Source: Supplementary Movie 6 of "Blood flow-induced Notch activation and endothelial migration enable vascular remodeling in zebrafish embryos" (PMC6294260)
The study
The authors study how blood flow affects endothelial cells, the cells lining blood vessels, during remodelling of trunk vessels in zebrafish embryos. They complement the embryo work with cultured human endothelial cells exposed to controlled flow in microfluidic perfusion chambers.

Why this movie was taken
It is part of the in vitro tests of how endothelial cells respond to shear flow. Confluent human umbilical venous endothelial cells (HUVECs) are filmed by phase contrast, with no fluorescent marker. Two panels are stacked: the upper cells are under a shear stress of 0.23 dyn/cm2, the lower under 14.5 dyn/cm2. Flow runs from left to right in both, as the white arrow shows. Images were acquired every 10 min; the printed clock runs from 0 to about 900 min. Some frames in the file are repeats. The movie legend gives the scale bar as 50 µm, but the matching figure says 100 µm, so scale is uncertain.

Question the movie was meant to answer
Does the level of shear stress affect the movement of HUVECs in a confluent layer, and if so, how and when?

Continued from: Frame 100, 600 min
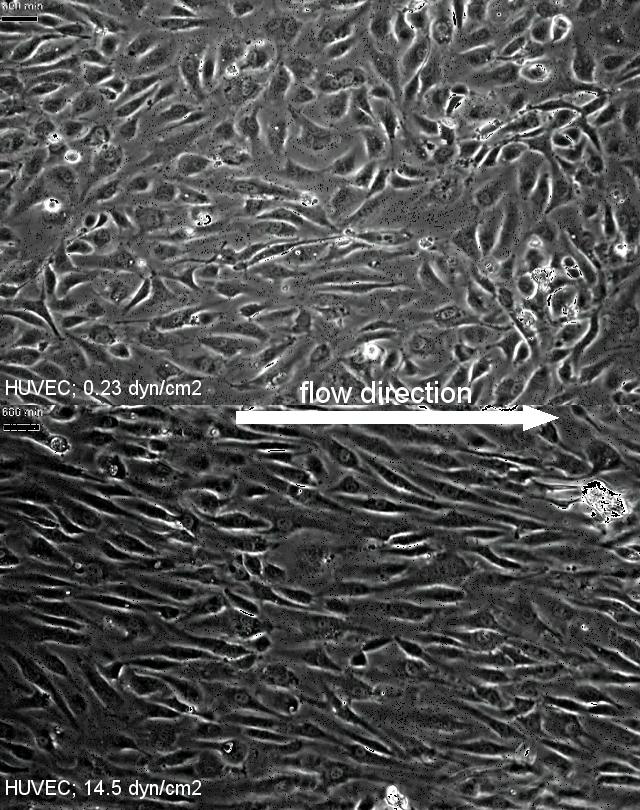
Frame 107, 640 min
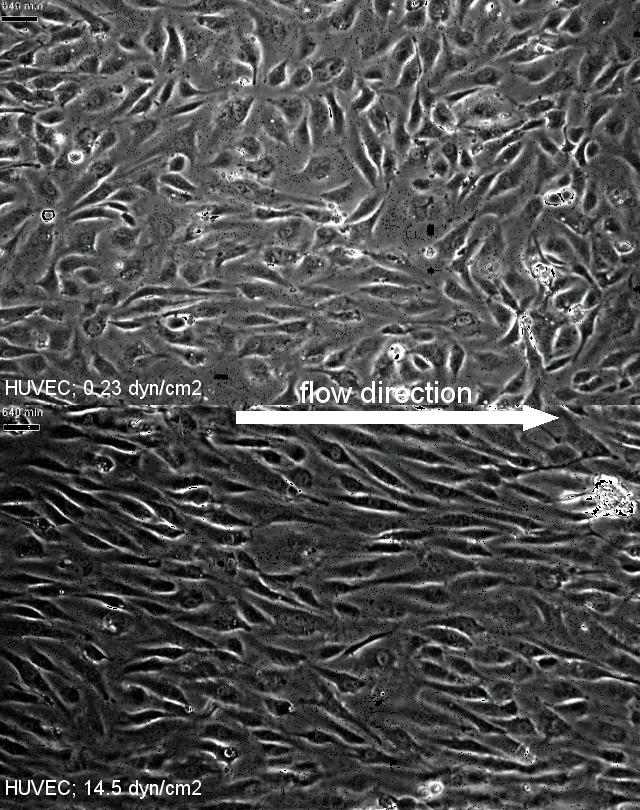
The strongly sheared endothelial cells are still migrating upstream as a sheet, with about four fifths of trackable regions moving against the flow. A broad, flat cell in the middle gains roughly half a cell length, as does a bright-rimmed spindle beside it, and the remaining compact granule-rich cell reaches the upstream edge. By contrast, the downstream clump slips slightly with the flow, and a refractile body at the lower border drifts downstream by most of a cell length in 40 min, probably loosely attached and pushed by drag. Spread, adherent cells and loose bodies thus move in opposite directions under the same load, which argues for active crawling. Alignment changes little: a bent cell straightens into an oblique spindle, probably by retracting one arm, while a few steep spindles remain in the lower upstream pocket.

Under weak shear, the central cord comes apart as short neighbours stretch into spindles standing steeply across the flow. Cells in the lower, downstream half stream with the flow for a time, giving the layer a slight downstream excess (about 53% of regions against 33%), probably a local collective swirl. One cell rounds up by 610 min and forms two bodies by 630 min, probably mitosis.

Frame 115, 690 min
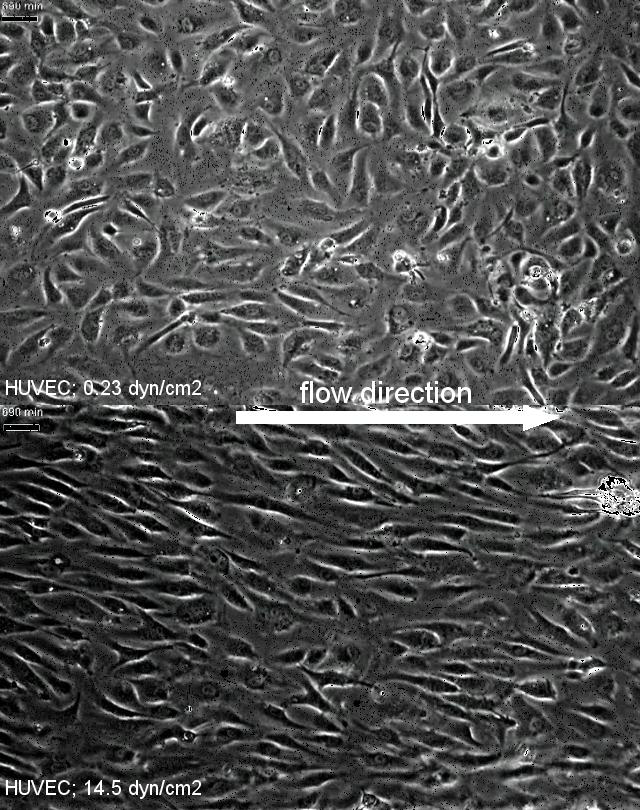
The strongly sheared endothelial cells keep crawling upstream along an axis that is now almost steady. About 85% of trackable regions move against the flow, at roughly a third of a cell length per hour. In the middle of the sheet, a cell with a clear nucleus and a nearby oblique spindle each gain roughly half a cell length, and a bright-rimmed cell or attached body near the lower border gains most of one, while the clump slips slightly with the flow. Unequal movements against drag still favour individual traction. In the lower upstream pocket, most spindles now share the axis or lie moderately oblique to it, with a curved cell still out of line: neighbours that resisted alignment for hours have gradually joined it.

Under weak shear, cells remodel around local cues. Compact cells gather into a chain across the flow, while others curl around the downstream clump, probably guided by contact. A slight downstream excess of movement continues. A bright pair seen at 640 min flattens by about 670 min, as daughters would. Between 680 and 690 min, a granular cell contracts into an irregular bright body with spiky remnants, probably retraction fibres; mitotic rounding or death could explain it.

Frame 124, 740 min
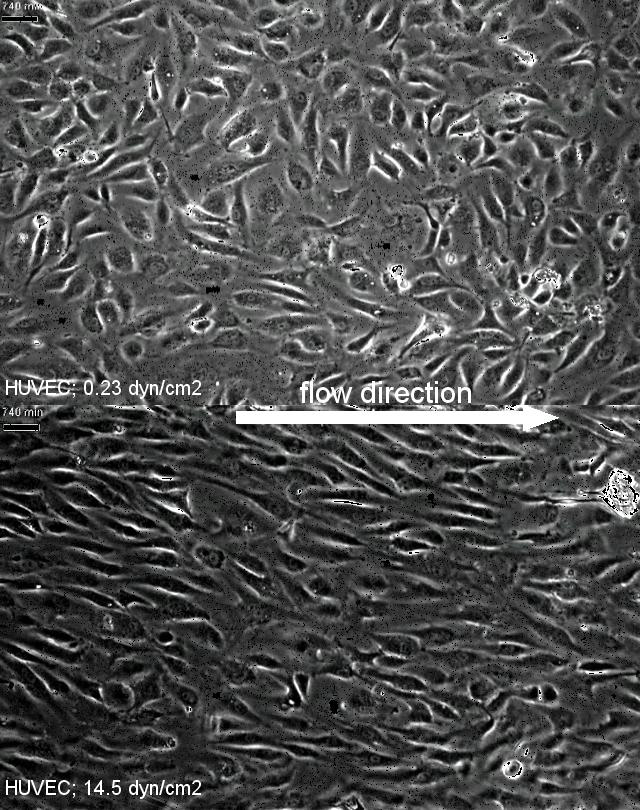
The strongly sheared endothelial cells hold a stable flow-parallel axis and keep moving upstream while division disturbs their order only locally. About four fifths of trackable regions move against the flow and one in twenty with it, slightly slower than before. Individuals differ: a bright-rimmed cell near the lower border creeps upstream by a fraction of a cell length and a cell with a clear nucleus barely moves, so single landmarks can hide the shared trend. Beside the downstream clump, one cell rounds up by 710 min and forms two bodies by 730 min, probably mitosis; others round up farther down, with outcomes still open. In the lower middle, an extended cell contracts into a compact V, probably by retracting processes.

Under weak shear, the spiky body from 690 min condenses and then looks irregular and fragmented, without spreading daughters, making death likelier than mitosis. Elsewhere, a bright pair at 710 min flattens by 730 min, probably after division. Spindles gather along the flow in one group and across it in another, while cells near the downstream clump converge like spokes: local order, probably from contact guidance. Upstream and downstream movements again nearly balance.

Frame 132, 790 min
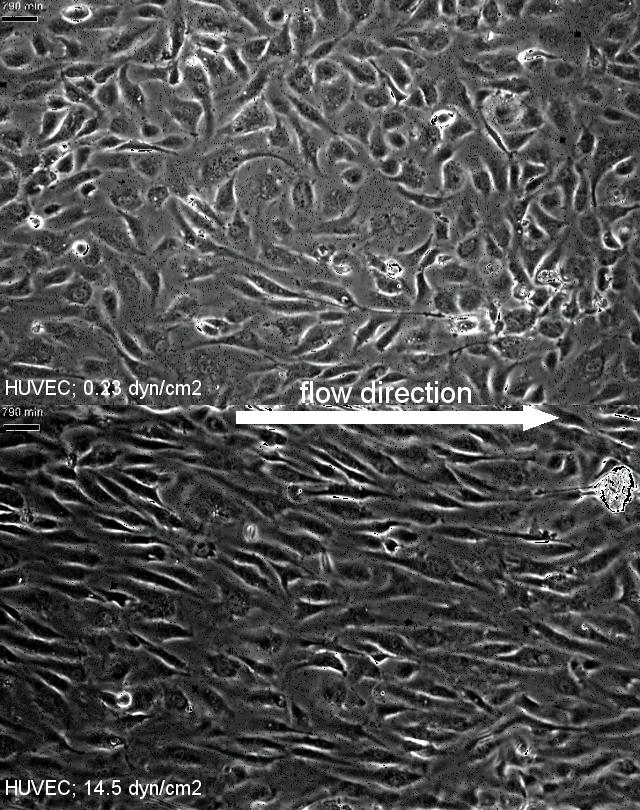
The strongly sheared endothelial cells keep their flow-parallel axis and their upstream heading, but the sheet is slowing. Over three quarters of trackable regions still move against the flow, now at about a quarter of a cell length per hour, down from more than a third at the peak. Individuals vary around this: the bright-rimmed cell near the lower border crawls upstream by roughly a cell length in steady steps, yet the cell with the clear nucleus and the downstream clump barely shift. Traction against drag is therefore probably regulated cell by cell. Division continues within the aligned sheet: a cell near the downstream edge rounds up by 750 min, shows two bodies by 770 min and then flattens, probably a mitosis. Another, in the lower upstream pocket, rounds up by 760 min and stays rounded.

Under weak shear, one spindle draws out a thin process more than a cell length downstream, ending at a granular bright cell that also moves that way. It could be active protrusion or an adherent strand pulled by the neighbour. Nearby, a cell rounded from 750 to 770 min gives way to two compact bodies, probably daughters. Orientations stay mixed, and a slight excess of upstream movement (48% of regions against 32%) is too small to call a shared heading.

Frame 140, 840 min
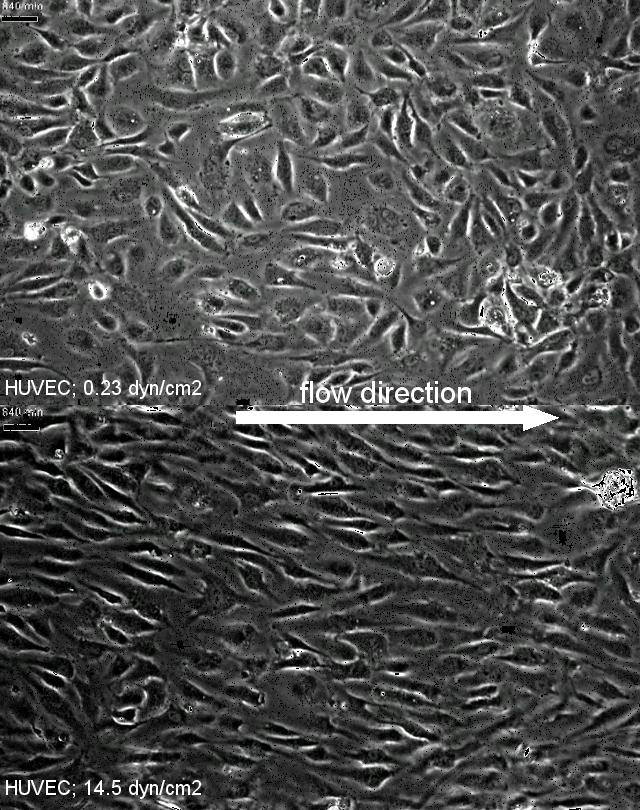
The strongly sheared endothelial cells hold their axis and keep creeping upstream at a reduced, uneven pace. Over three quarters of trackable regions move against the flow, by about a quarter of a cell length per hour. A bright-edged cell in the middle gains roughly half a cell length, while the downstream clump barely moves. The long strand on the clump's upstream side shortens, probably as attached cell material retracts or breaks. In the lower upstream pocket, the cell rounded since 760 min turns irregular by 810 min and gives way to curved, close-packed profiles by 840 min. This could be two daughters respreading, though they cannot be separated clearly.

Under weak shear, the long process disappears by 820 min as its granular partner moves downstream and spreads among its neighbours. It was therefore transient, perhaps a strand stretched between the cells and then released, rather than lasting polarity. Nearby, a triangular cell contracts into a refractile oval by 830 min and lengthens again by 840 min, so the contraction does not yet indicate mitosis. Another cell rounds up toward the upstream edge. Orientations stay mixed, but slightly more of the layer moves upstream than downstream (48% against 29%), a weak bias that has now lasted over an hour and a half.

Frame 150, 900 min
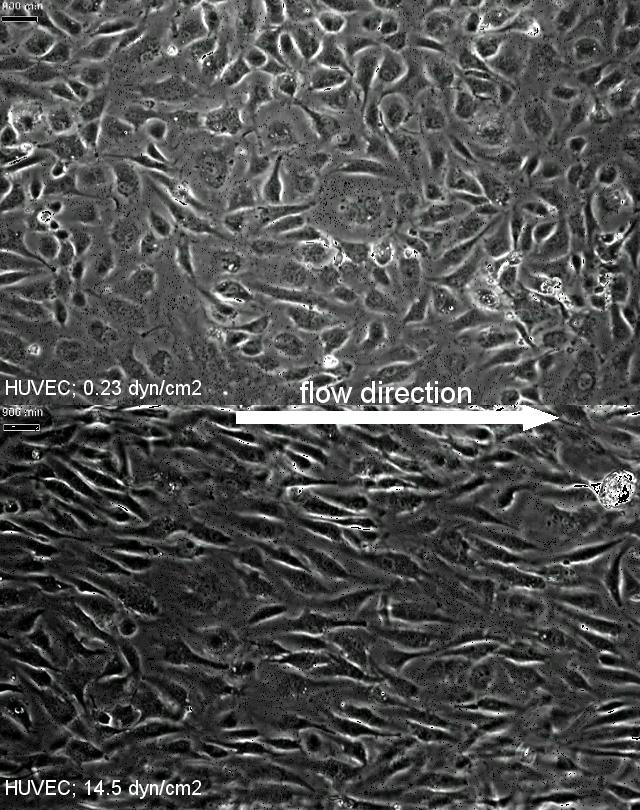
The strongly sheared endothelial cells end the movie elongated along the flow and still crawling against it, more slowly than at their peak. Three quarters of trackable regions move upstream, by about a fifth of a cell length per hour. A bright-edged spindle in the middle and a particle-bearing cell near the upstream edge each gain roughly half a cell length, while the downstream clump barely shifts. Alignment stays incomplete: a crescent-shaped cell stands across the flow downstream, and in the lower upstream pocket irregular profiles persist where the possible division was, so daughters remain unconfirmed.

Under weak shear, cells around the downstream clump part and its bright material spreads into separate pieces. A long, thin process disappears, and one cell rounds up by 870 min and remains rounded. No axis appears, but about half the regions move upstream and a fifth downstream, so the late bias is now distinct. It may be a collective swirl, like the opposite drift after 600 min, or a slow response to weak flow.

Across 15 h, then, strong shear adds direction to cells that move anyway: an upstream bias and local alignment both appear by about 2 h, grow together, and reach most of the sheet by 4 to 5 h. Shear-set front-rear polarity is the likely cause.

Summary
Endothelial cells in a confluent layer crawl by gripping the matrix while remodelling junctions with their neighbours. Flow drag, sensed at junctions and the cell surface in other studies, can bias this motility. Both layers began with mixed orientations and were rearranging by 70 min. Under 14.5 dyn/cm2, an upstream heading and a flow-parallel axis arose together. By 130 min about half the trackable regions moved upstream and 14% downstream; by 270 min this was 83% against 7%. Cell outlines within 30 degrees of the flow rose from 40% to 73% by 270 min and about 85% from 380 min. Net upstream movement peaked at 230 to 330 min, at just over a third of a cell length per hour, and slowed to a fifth by 900 min. Specks fixed in the field stayed put, so the field was not drifting. Under 0.23 dyn/cm2, cells kept reshuffling, forming and dissolving bundles, arcs and chains, probably through contact guidance, without a lasting axis. Their movement was balanced until about 600 min, drifted slightly downstream to 690 min and slightly upstream after 740 min. Probable mitoses occurred in both layers.

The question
Yes. In this pair of fields, shear level affects the direction of movement far more than its amount. Strong shear made a sheet-wide upstream heading within 2 to 5 h, which lasted to the end; weak shear did not. Weakly sheared regions covered slightly more path per hour, but wandered; strongly sheared ones went straighter. Alignment did not clearly come first: both reached half their final level at about 3 h. In other HUVEC work the Golgi and microtubule organizing centre shift upstream of the nucleus at 7.2 dyn/cm2 or more, faster at higher shear (PMC3798183), a likely basis for the heading; this movie does not report polarity. There is one field per condition, starting density appeared to differ, and regions were followed rather than every cell. Tracking nuclei in replicate chambers would settle it. The weak layer's late upstream bias, half that of the strong layer in the last hour, needs a longer film and a no-flow control.

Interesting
Strongly sheared cells in a pocket whose spindles stood across the flow still moved upstream at about three quarters of the pace elsewhere from 230 to 430 min, and joined the common axis only by about 690 min. Heading may therefore not require alignment. I am fairly sure. Track nuclei with a Golgi marker, and compare each cell's polarity, axis and speed.

Weakly sheared cells were often long spindles in bundles at 270 and 470 min, but many looked shorter and more polygonal by 900 min, beside some very broad cells. Crowding from division or maturing junctions could explain this, and perhaps the late slowing under strong shear. I am moderately sure of the change, not of its cause. Count nuclei and image VE-cadherin, with and without blocking proliferation.

Strongly sheared cells apparently rounded, divided and respread without disrupting the wider axis. Neighbours or flow may re-instruct daughters. I am fairly sure of several divisions but unsure how quickly daughters repolarise. Follow labelled chromatin and actin through mitosis, and stop flow at division to separate the two cues.

